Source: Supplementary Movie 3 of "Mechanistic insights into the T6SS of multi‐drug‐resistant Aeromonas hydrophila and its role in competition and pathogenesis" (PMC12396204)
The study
The authors characterise the T6SS, a contractile injection apparatus, of the clinical isolate A. hydrophila AH54, and test what it does in encounters with other bacteria and with amoebae.

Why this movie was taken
It is one of a pair of time-lapse mixtures of AH54 ("predator") and Escherichia coli MG1655 ("prey"); the other uses wild-type AH54. Here AH54 carries a vasK deletion (a T6SS gene; T6SS-deficient mutant) and vipA_sfGFP, a sheath protein fused to GFP. AH54 is green, E. coli has no fluorescent label, and propidium iodide (PI, red) marks dead cells. Single-panel overlay of PI, GFP and transmitted light; confocal, about 2:1 predator to prey, on an LB agarose pad at 28°C. Printed counters run from 0 to 160 without a unit, probably frame numbers. The interval is uncertain: the movie legend says 2 min, the methods say 60 s over 2 h. Scale bar 5 µm.

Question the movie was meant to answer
What happens to the E. coli and AH54 cells over time when AH54 lacks vasK?

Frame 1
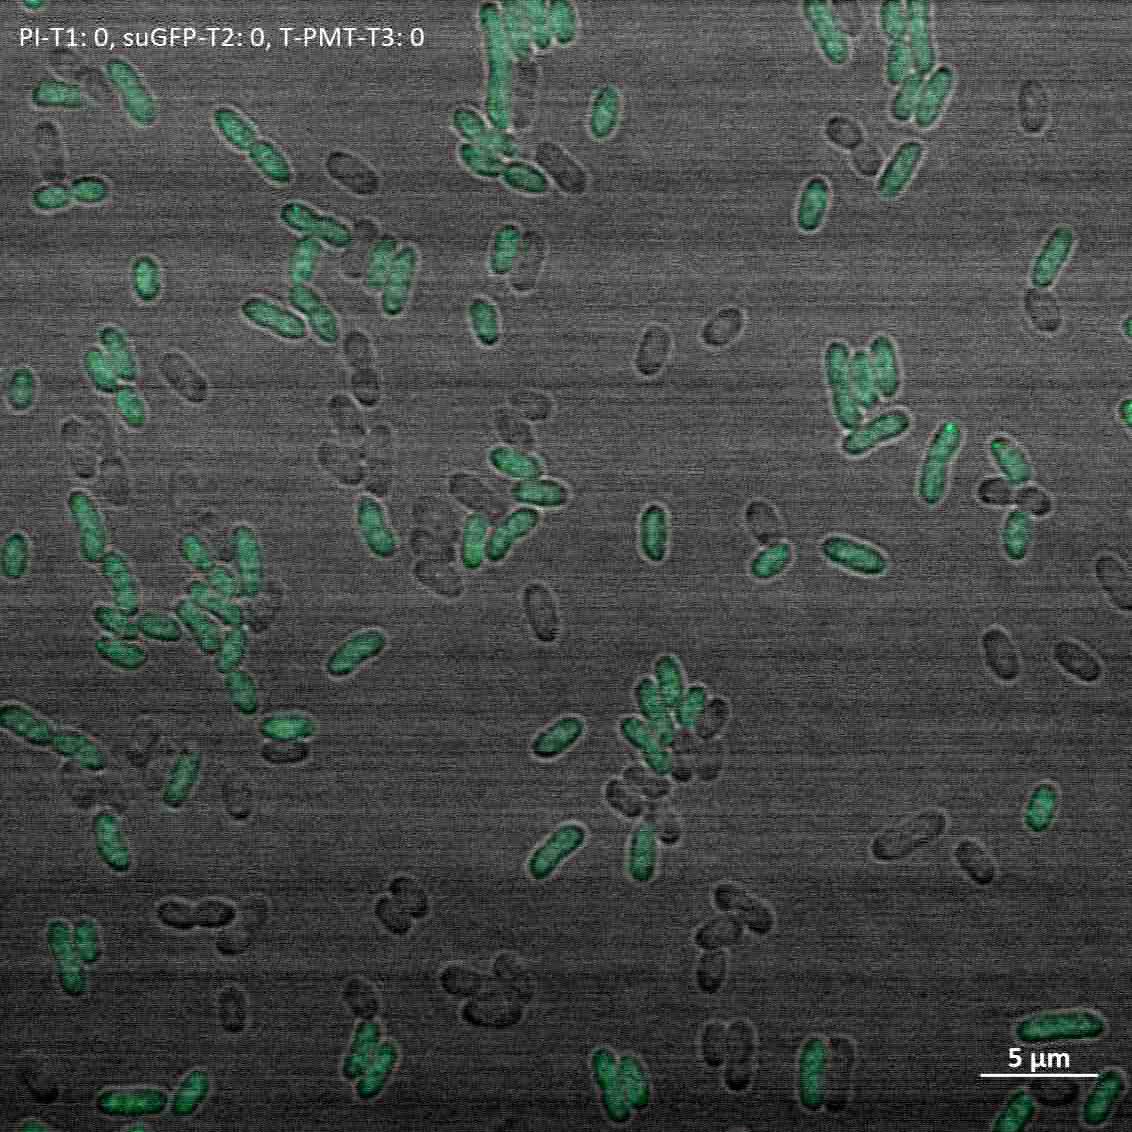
The system is a two-species contact assay between A. hydrophila AH54 and E. coli, in which killing would normally need touch. In T6SS-bearing bacteria, VipA and VipB polymerise into a long sheath around an Hcp tube, on a baseplate docked to a membrane-spanning complex. The sheath contracts within milliseconds, drives the effector-loaded tube into a neighbour, and is then recycled. VasK, the TssM/IcmF-type inner-membrane protein, forms part of that complex, so its loss should leave the sheath subunits without a proper firing platform. The experiment asks whether E. coli survives and grows beside AH54 once this weapon is disabled.

At the start, VipA-sfGFP is spread through the cytoplasm of nearly all AH54 cells, with no clear cell-spanning sheaths, as expected if most subunits stay unassembled. A few cells carry a compact focus, mostly near a pole; this is probably aggregated or unproductively assembled VipA, though one frame cannot exclude a short sheath. Unlabelled E. coli lie singly, in small groups and pressed against AH54, so contact is already available. No cell shows clear PI staining, so envelopes appear intact in both species. Constricted and paired cells suggest that both are dividing or have recently divided.

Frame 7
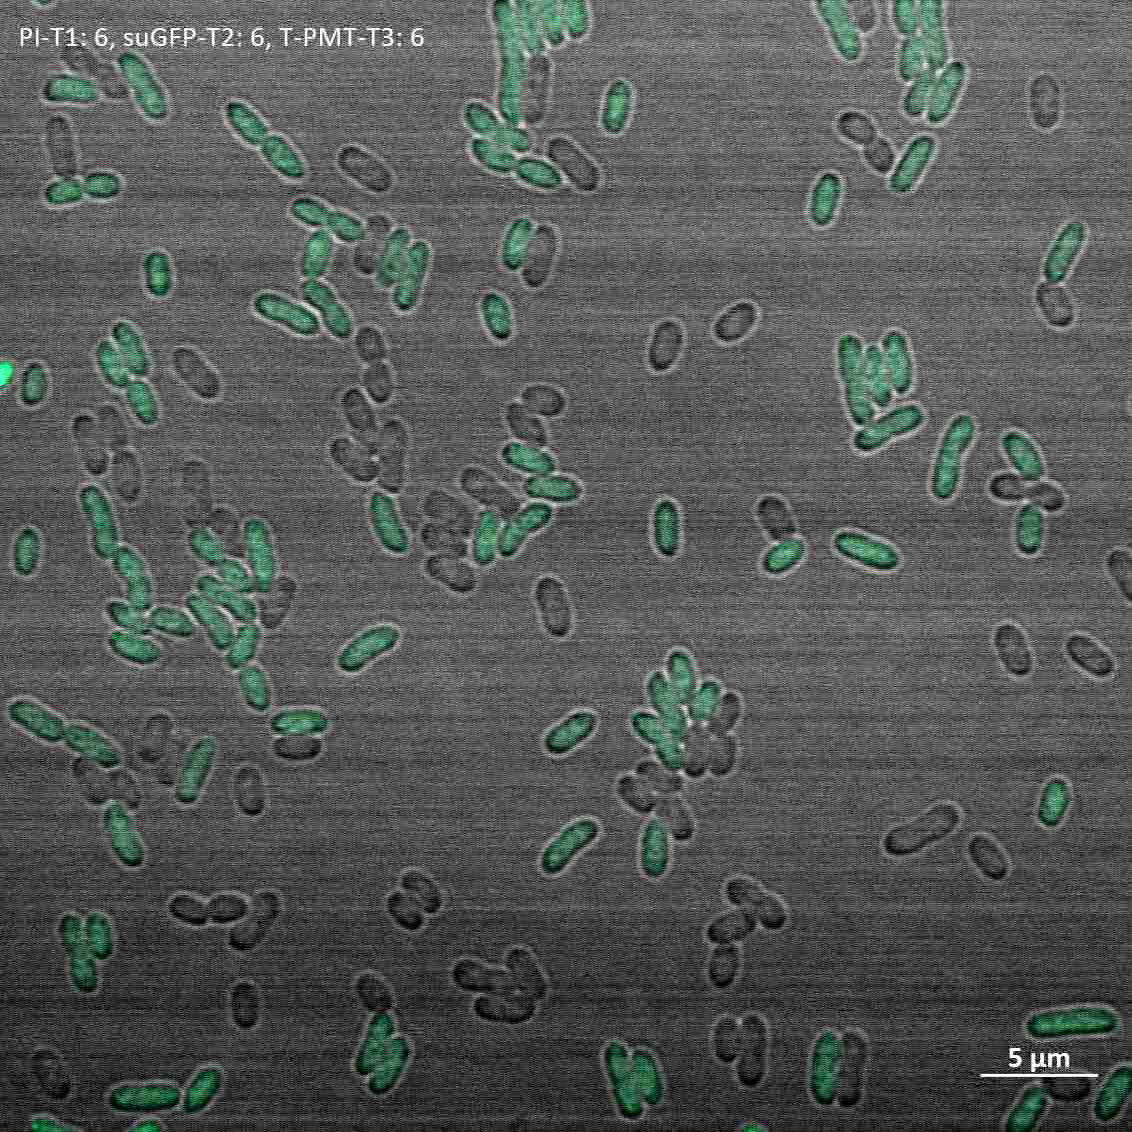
E. coli tolerates contact with the vasK mutant over these six counts (about 6 to 12 minutes, depending on the true interval). Prey flanked by or wedged among AH54 cells keep their rod shape and dense bodies, and neither species takes up PI. Faint E. coli beside the AH54 clusters now have complete outlines; a focus shift explains this, so their earlier pallor was not lysis. Growth is barely measurable: some longer rods seem slightly longer, and no division is clear, so this interval shows survival more than proliferation.

VipA-sfGFP stays diffuse in most AH54 cells, with no clear extended sheaths, consistent with subunits lacking a firing platform. The bright polar focus in one elongated cell holds its place through count 5 and is then barely visible. That is longer than a V. cholerae sheath needs to assemble, fire and be taken apart (PMC4632598), which favours an aggregate, although repeated assembly at one site is possible and its present loss could be disassembly or a change of focal plane. An exceptionally bright body that drifted into view contains concentrated VipA-sfGFP, but its cell is cut off by the field edge.

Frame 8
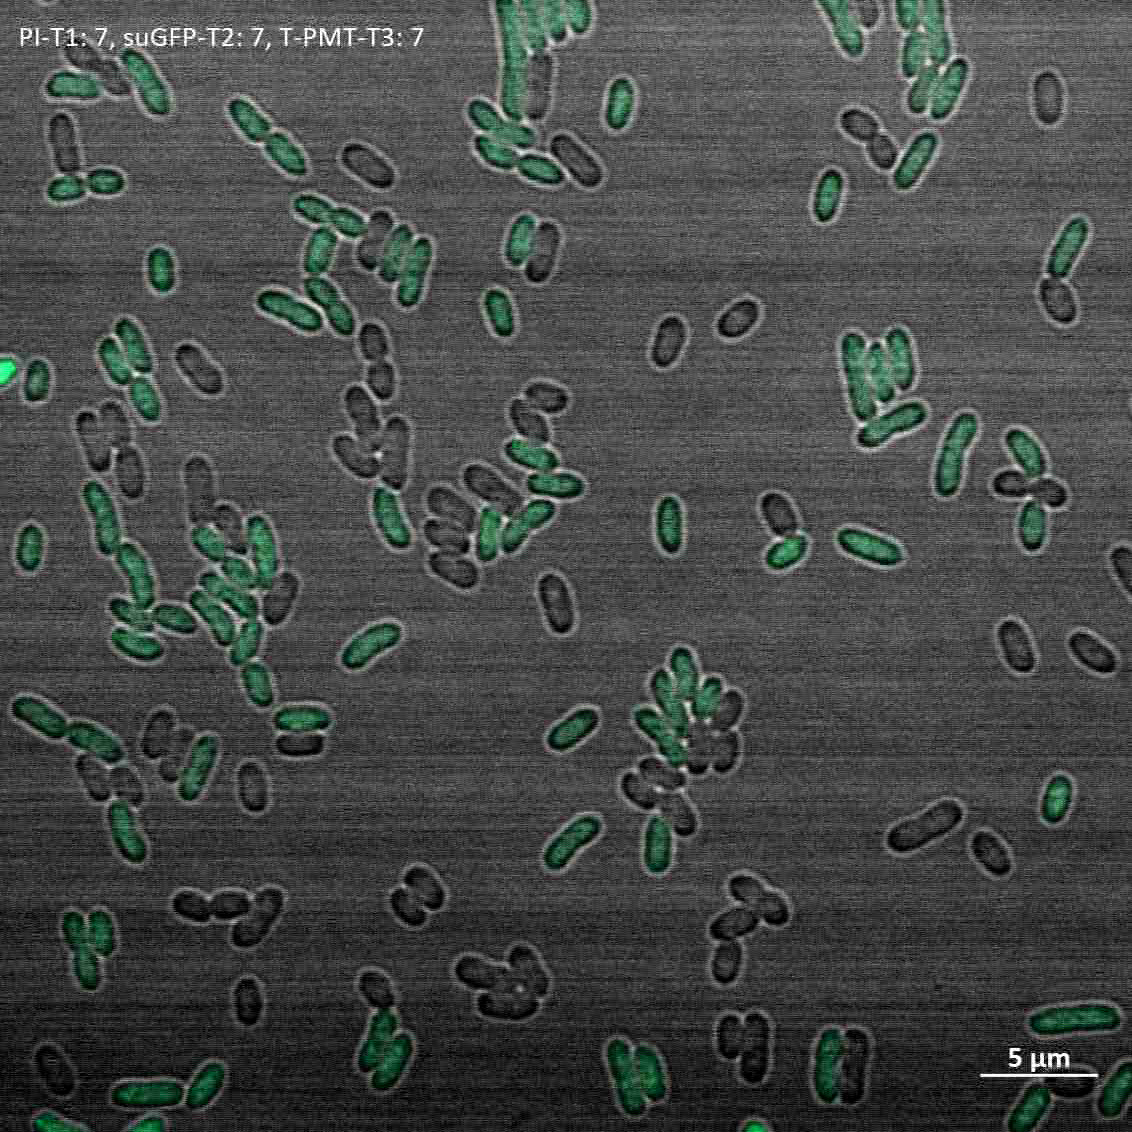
Neither species visibly changed over this single count (1 to 2 minutes), so E. coli is still tolerating contact with the vasK mutant. Prey wedged into the mixed clusters, and those lying flank to flank with an AH54 cell, keep intact rod outlines, and no cell takes up PI. The bodies look darker and the outlines sharper in both species at once, which is a focus shift rather than a change in the cells. Growth over one count is too small to measure, and no division completes.

VipA-sfGFP again fills the AH54 cytoplasm without clear cell-spanning sheaths. In other T6SS-bearing bacteria, sheaths assemble, fire and disassemble within seconds to minutes, so single events could fall between frames. Their absence from so many cells in successive frames still argues against frequent assembly. The very bright body at the field edge ends in a rounded pole about as wide as a cell, with signal right across it, so it is more likely an AH54 cell holding unusually abundant VipA-sfGFP than a compact aggregate, though the rest of it remains out of view.

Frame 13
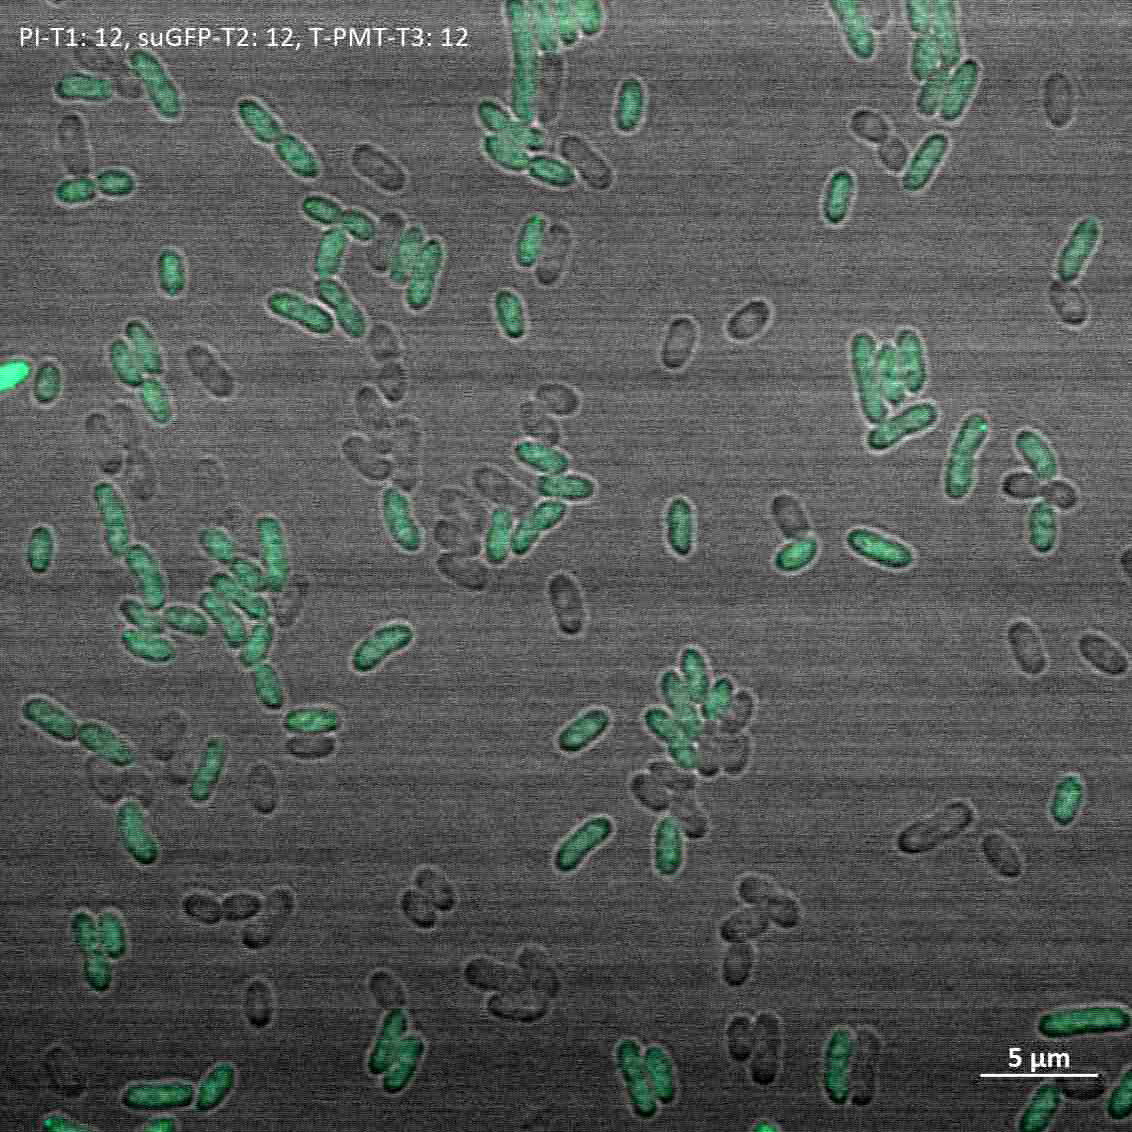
E. coli still shows no sign of being killed by the vasK mutant after five more counts (5 to 10 minutes). Prey lying flank to flank with AH54 or wedged into its clusters hold their places without lasting PI uptake; a pinpoint of PI signal on one prey cell near the left-hand AH54 at count 8 is gone one count later, which fits noise better than a permeable cell. Several E. coli beside the left-hand clusters have become very pale, one almost invisible, but prey without an AH54 neighbour fade too and AH54 outlines also weaken. A focus shift therefore explains this better than lysis. Growth remains too slight to measure, and no division is clear.

VipA-sfGFP still fills most AH54 cells, without clear cell-spanning sheaths. The polar focus in the elongated cell, weak or missing from count 6, returns at count 11 at the same pole. Its reappearance there fits a lasting deposit passing in and out of focus, although repeated assembly at one site is possible. A few other cells also carry small foci. More of the very bright cell at the field edge is now in view, and signal fills it throughout.

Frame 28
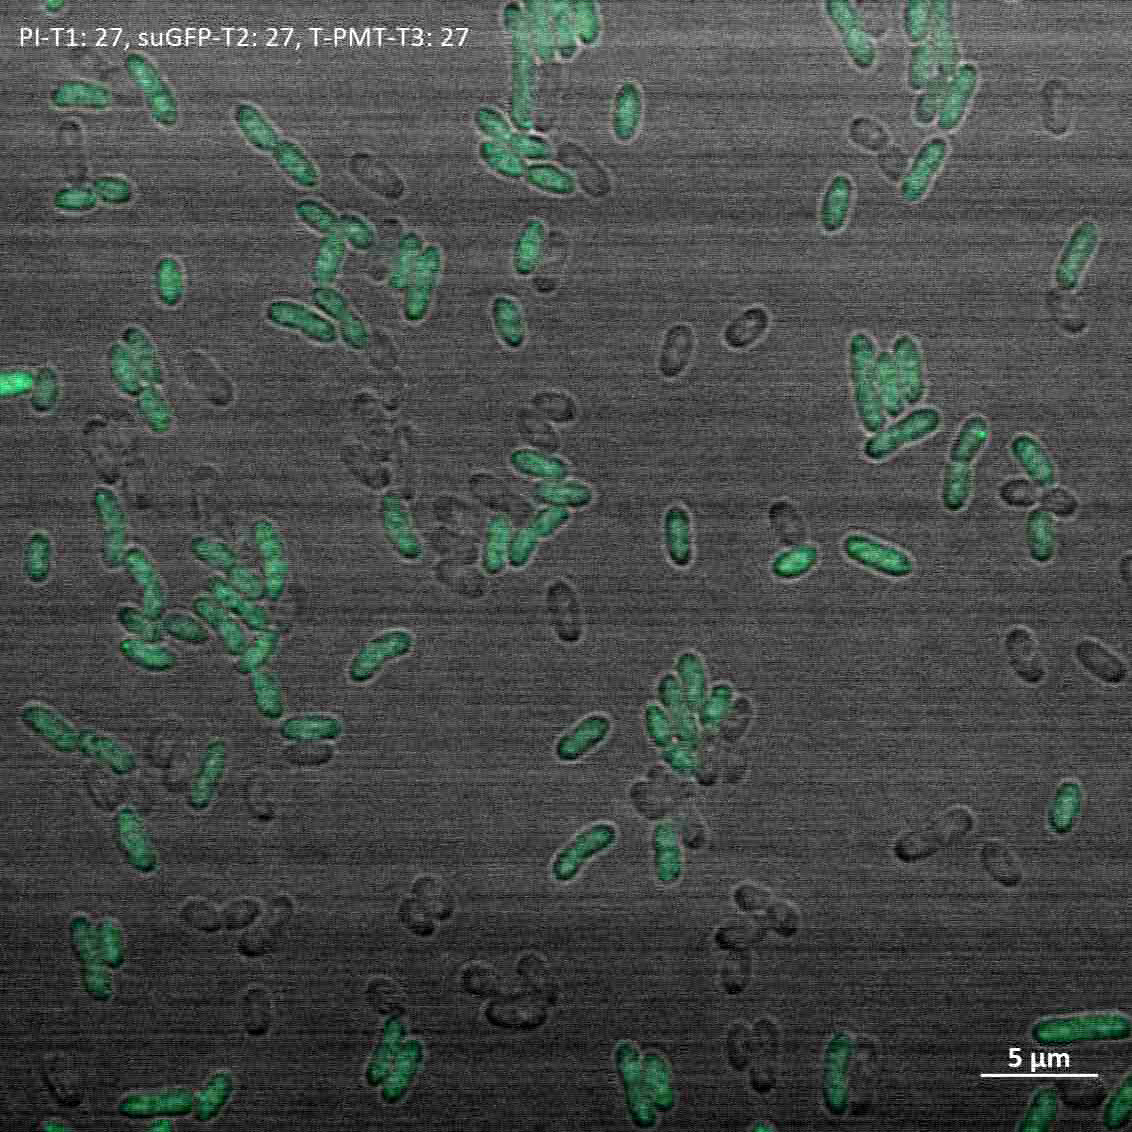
Both species are now moving through division, so E. coli is not merely surviving beside the vasK mutant. Over these 15 counts (15 to 30 minutes), an elongated AH54 cell with only a faint indentation pinches at its middle into two lobes; presumably FtsZ-guided septal wall synthesis is drawing the envelope inward. A long E. coli rod, away from AH54, shows a similar waist, though it was already slightly indented and uneven focus exaggerates the step. Neither pair has clearly separated. Most other cells lengthen little, and the area covered by VipA-sfGFP-bearing AH54 has grown only about 12% since the start, which may reflect a lag after transfer to the pad.

Prey touching AH54 stay in place without PI uptake. The nearly invisible E. coli beside the left-hand cluster regained a complete rod outline during the interval before fading again with focus, which supports my reading that it had not lysed.

VipA-sfGFP remains mostly diffuse. The dividing AH54 cell keeps its bright focus near the same pole, now in one lobe, in nearly every frame of the interval. That fits a stable aggregate or stalled assembly better than a cycling sheath, although repeated assembly at one site remains possible.

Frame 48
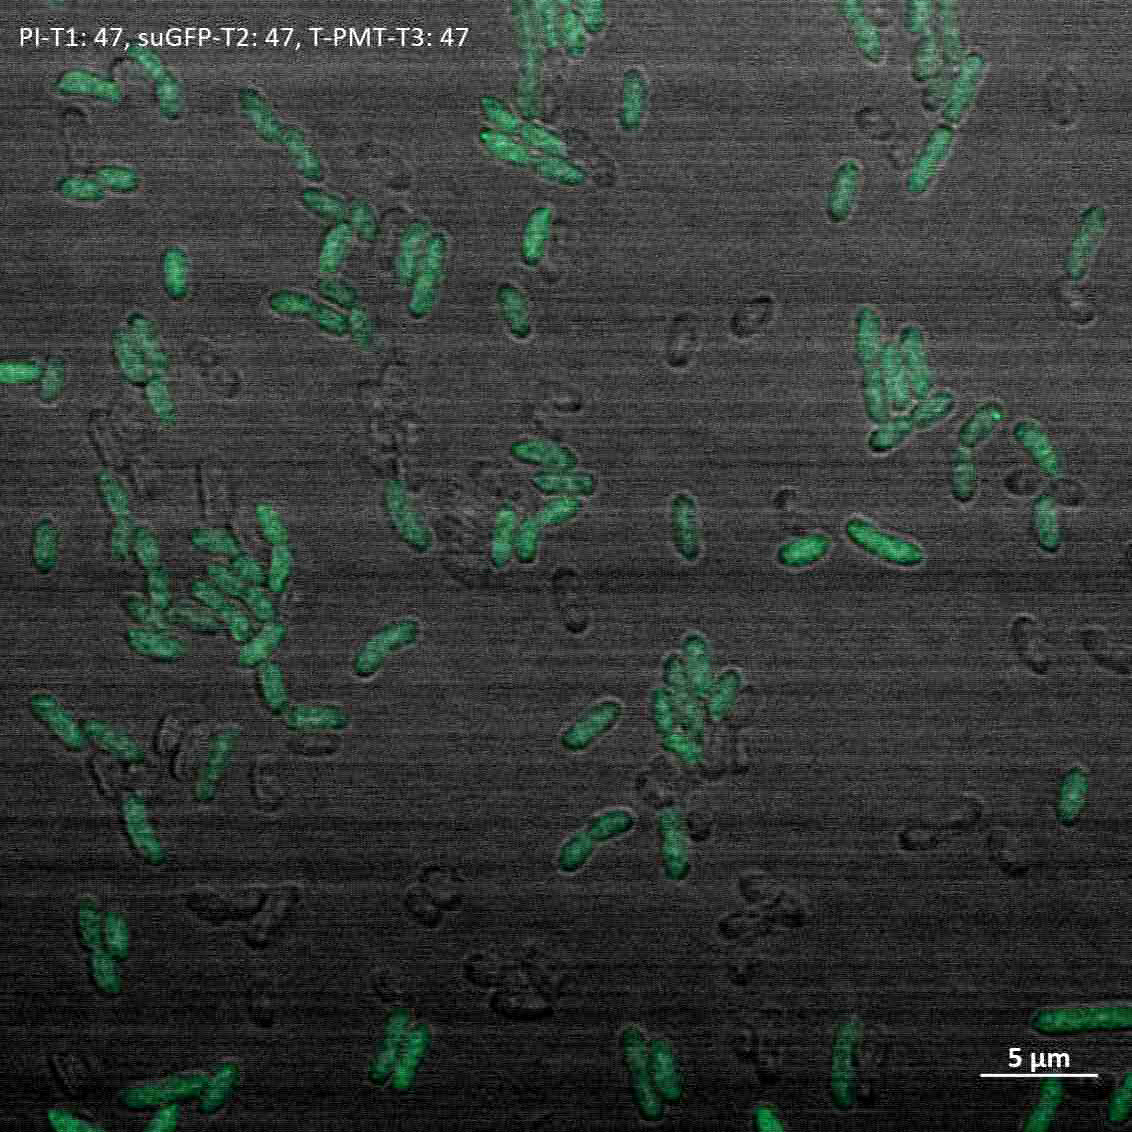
AH54 has moved from occasional to widespread division over these 20 counts (20 to 40 minutes), consistent with cells leaving the suspected lag. Several rods that were nearly straight now have deep waists or lie as angled pairs, in the clusters and alone. The earlier pinching cell has narrowed further and bent at its septum, as daughters often do when they push apart on agar. E. coli is slower to show this, but a rod near an AH54 cluster has also developed a waist.

Prey touching AH54 still show no evidence of killing: their complete, dense outlines were visible midway through the interval, and no cell fills with PI. Their present pallor affects isolated prey too, so it is again defocus.

VipA-sfGFP remains diffuse, without clear cell-spanning sheaths. The focus in the dividing AH54 cell stays near the same pole of one lobe, strengthening the case for a stable aggregate or stalled assembly, although sampling cannot exclude repeated assembly there.

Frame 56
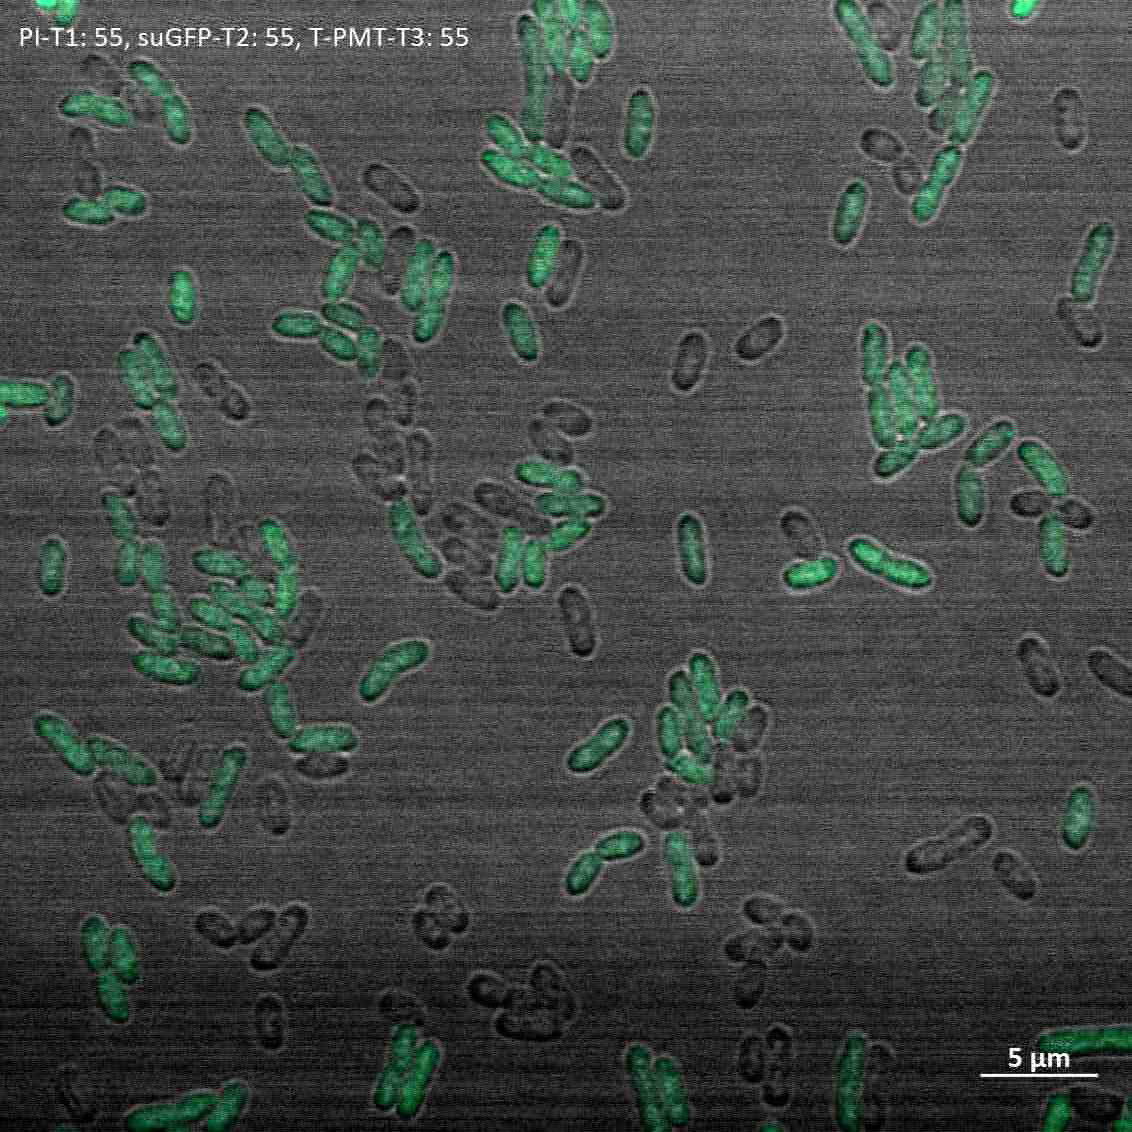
E. coli remains intact beside the vasK mutant over these eight counts (8 to 16 minutes). Prey that looked ghostly, including those packed against AH54 in the mixed clusters, again show complete outlines and dense bodies, and no cell fills with PI. Because isolated prey recover the same contrast, this is refocusing rather than repair.

Division advances in small steps. In one AH54 pair away from the clusters, the junction narrows and the halves hinge further apart, as expected late in septation, while a bright AH54 rod deepens its mid-cell notch. Several E. coli also have waists, but the long isolated rod remains joined, so prey are preparing to divide without an obvious jump in number.

VipA-sfGFP stays diffuse, without clear cell-spanning sheaths. The polar focus in the divided AH54 cell lasts through count 52, fades as the cells come into sharp, dark focus at 53 and 54, and is only a faint trace at 55; one in an upper cluster is also lost. Loss together with refocusing suggests they left the optical plane, though disassembly is possible. Since the focus has held one pole since the start, a lasting deposit is still the likelier reading.

